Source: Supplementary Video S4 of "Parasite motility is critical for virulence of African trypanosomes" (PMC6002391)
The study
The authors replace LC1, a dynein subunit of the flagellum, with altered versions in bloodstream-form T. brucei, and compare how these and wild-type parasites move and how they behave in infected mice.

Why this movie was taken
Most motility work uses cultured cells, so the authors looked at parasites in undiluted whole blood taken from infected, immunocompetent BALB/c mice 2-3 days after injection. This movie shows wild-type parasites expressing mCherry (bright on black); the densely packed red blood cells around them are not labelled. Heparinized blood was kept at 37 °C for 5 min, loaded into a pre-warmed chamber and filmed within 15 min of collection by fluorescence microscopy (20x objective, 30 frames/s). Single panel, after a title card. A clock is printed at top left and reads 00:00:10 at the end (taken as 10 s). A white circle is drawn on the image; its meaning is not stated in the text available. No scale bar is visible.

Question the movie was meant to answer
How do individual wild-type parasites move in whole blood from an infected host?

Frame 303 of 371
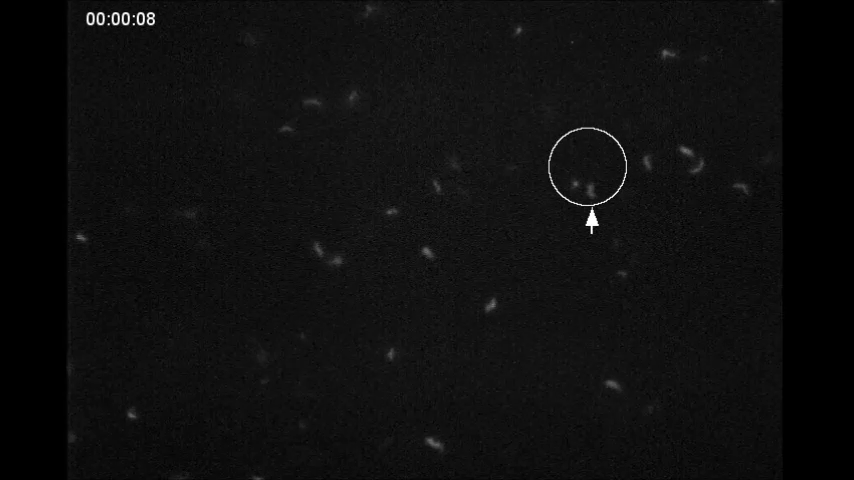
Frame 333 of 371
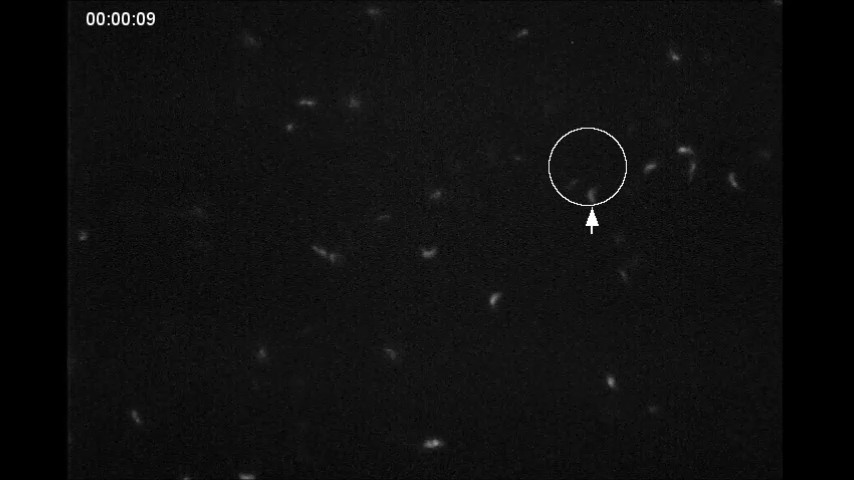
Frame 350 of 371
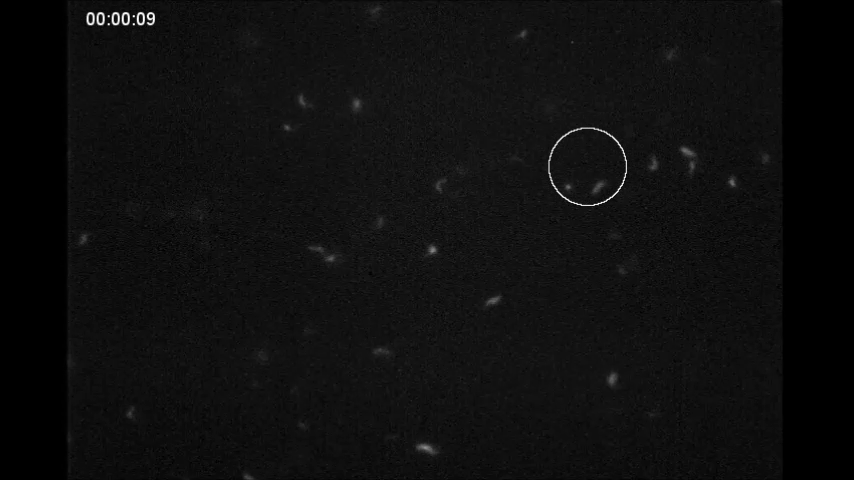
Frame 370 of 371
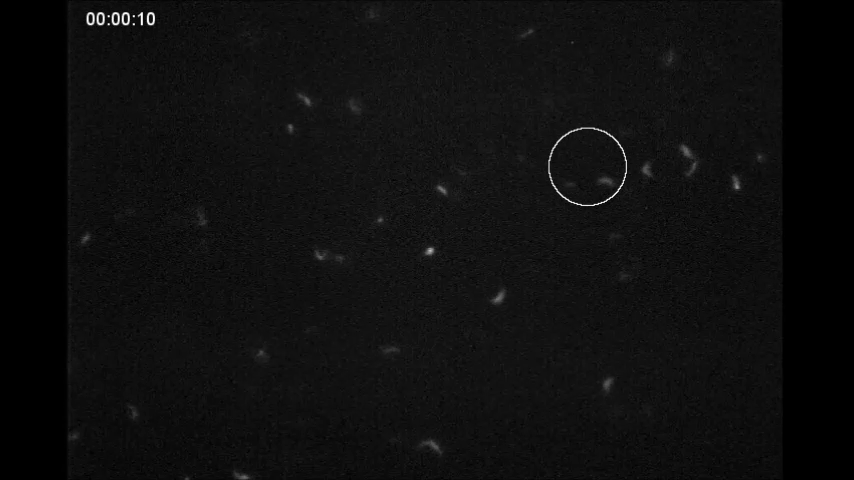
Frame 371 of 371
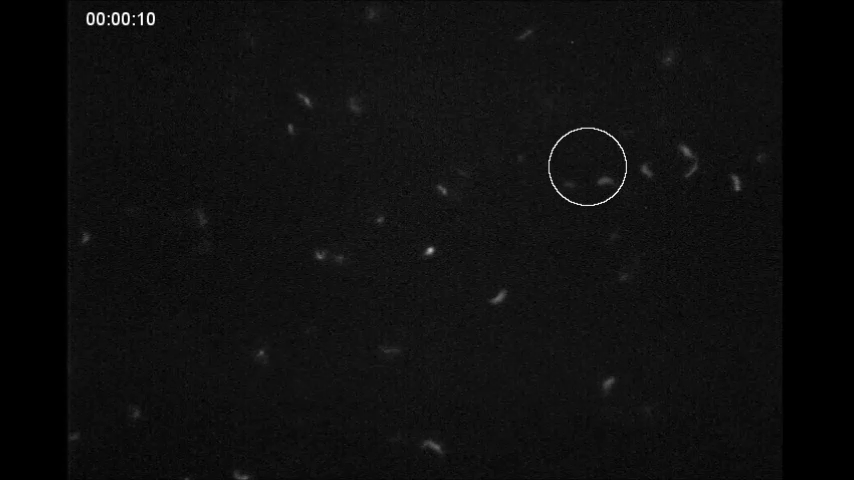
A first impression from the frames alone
The followed cell leaves a dead stop on a sharply different heading without turning end over end. Seen: after halting, the body changes from upright to oblique at close to full projected length, then makes its fastest travel inward and toward the outside neighbour. The arrow is present during the halt and start of the turn and gone by frame 350. Known: T. brucei can reverse by changing wave direction, and crowded obstacles can induce backing up. Inference: the previously trailing end probably led away, so the cell may escape a dead end by backing out. A pivot at the rim or elastic push from red cells remains possible because cell poles are unmarked.

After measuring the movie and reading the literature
Parasite stops, then leaves other end first
One sleeping-sickness parasite in mouse blood drifted one way, made no headway for 0.7 s, then left faster on a new heading with its other end in front, a reversal the authors had already marked with the arrow and described in the video legend.

First, what could not be shown: wave direction cannot be read at 30 frames/s, no obstacle is visible because red cells are not imaged here, and my attempt to identify the poles from the pixels was not reliable. The mechanism and the idea of escape are therefore untested.

What is seen, in 1 of 1 followed cell, is a clean change of leading end. The circled wild-type parasite drifts downward at 7-12 px/s, makes no net progress for 0.7 s (frames 314-335) while its body keeps swinging, then leaves up and to the right at 20-25 px/s, about 122 degrees off its old heading. Its best half-second after the halt is 25 px/s against 16 px/s before. The ends can be followed because the projected length stays above 12 px, and the end that was 15 px behind becomes 16 px ahead. Other objects in the field moved a median of 1 px over the same frames, so drift is not the cause.

The first reader was right that the trailing end took the lead. "Backing out of a dead end" is another matter. The authors' legend says this very cell translocates posterior end leading and switches direction at the arrow, time stamp 0:09. On that polarity it backed in and left forwards. My own pole tests do not settle it. The leading end on departure is the more mobile one (ratio 1.72, interval 1.17-3.06, from frame 300), as expected of the anterior. Yet the same measure agreed with the legend for only one of two reference cells in S5, and end width pointed slightly the other way.

A rough screen finds centroid reversals in 15 of 127 wild-type tracks (S4, S5) and 0 of 73 LC1 mutant tracks. It depends on the threshold: with a stricter one it is 3 against 0, p = 0.30, and with a looser one mutants score too. It also missed the followed event, because that track broke at frame 331. It is at most consistent with the authors' statement that mutants beat without translocating.

The main text reports pauses and reversals in S4 and S5; Figs 1-4 and Supplementary Figs S1, S6 and S7 plot nothing about this cell. Beat reversal in T. brucei in blood films is already resolved in PMC4752354, and reversal as trap escape proposed in PMC3499580. What is left is one cell's speeds and timing. Low interest.

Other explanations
Same end leads after a pivot (about 5%): the axis stays resolved and puts the other end in front. Fast out-of-plane swaps between frames cannot be wholly excluded at this blur.
Passive elastic push by red cells as the main cause (about 5%): cannot be excluded for the first frames; against it, the run covers 21 px in its best second, more than a body length (median about 16 px).
Flow or stage drift (under 1%): other objects median (0, 1) px.
Tracking artefact of circle or arrow (under 2%): overlay masked, and the montage shows the same by eye. The overlay did break the automatic screen's track at 331, not the dedicated track.

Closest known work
Nearest: PMC6002391 (source; text passages, figures and legend opened): the same cell and event, stated in words. Left as new: only the numbers (stall length, heading change, speeds) for one event.
PMC4752354 (passages opened): T. brucei in wet blood film, two persistent swimming stretches, a short tumble, then beat reversal and backward swimming. Same behaviour with wave direction resolved; there forward then backward, here the reverse order by the legend.
PMC3499580 (passages opened): about half of persistent swimmers in narrow pillar arrays or collagen swim backwards by reversing the beat, proposed as trap escape. Same idea as the first reader's; there obstacles are visible and the escape is backwards.

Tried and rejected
End width and brightness as pole marker: width differences 0.1-0.2 px and, if anything, wrong way. End mobility as pole marker: recovers 1 of 2 reference cells in S5, so not relied on. The S5 lower-right run in a check crashed on a wrong start point and was redone in a check. Automatic arrow detection failed. 
Reversal screen: I first said it flags the followed cell; that was true only of the dedicated track, and the automatic screen misses it. Wild-type 15 of 127 (S4, S5) versus mutant 0 of 73, p = 0.0013 at 8 px; but at 10 px it is 3 of 127 versus 0 of 73, p = 0.30, and at 5 px mutants also score (9 of 73 unscaled, 5 of 73 when scaled to their larger image). Mutant bodies appear about 1.25 times larger on screen (20 versus 16 px), and tracks are not independent animals. Suggestive only. No scale bar, so speeds stay in pixels.

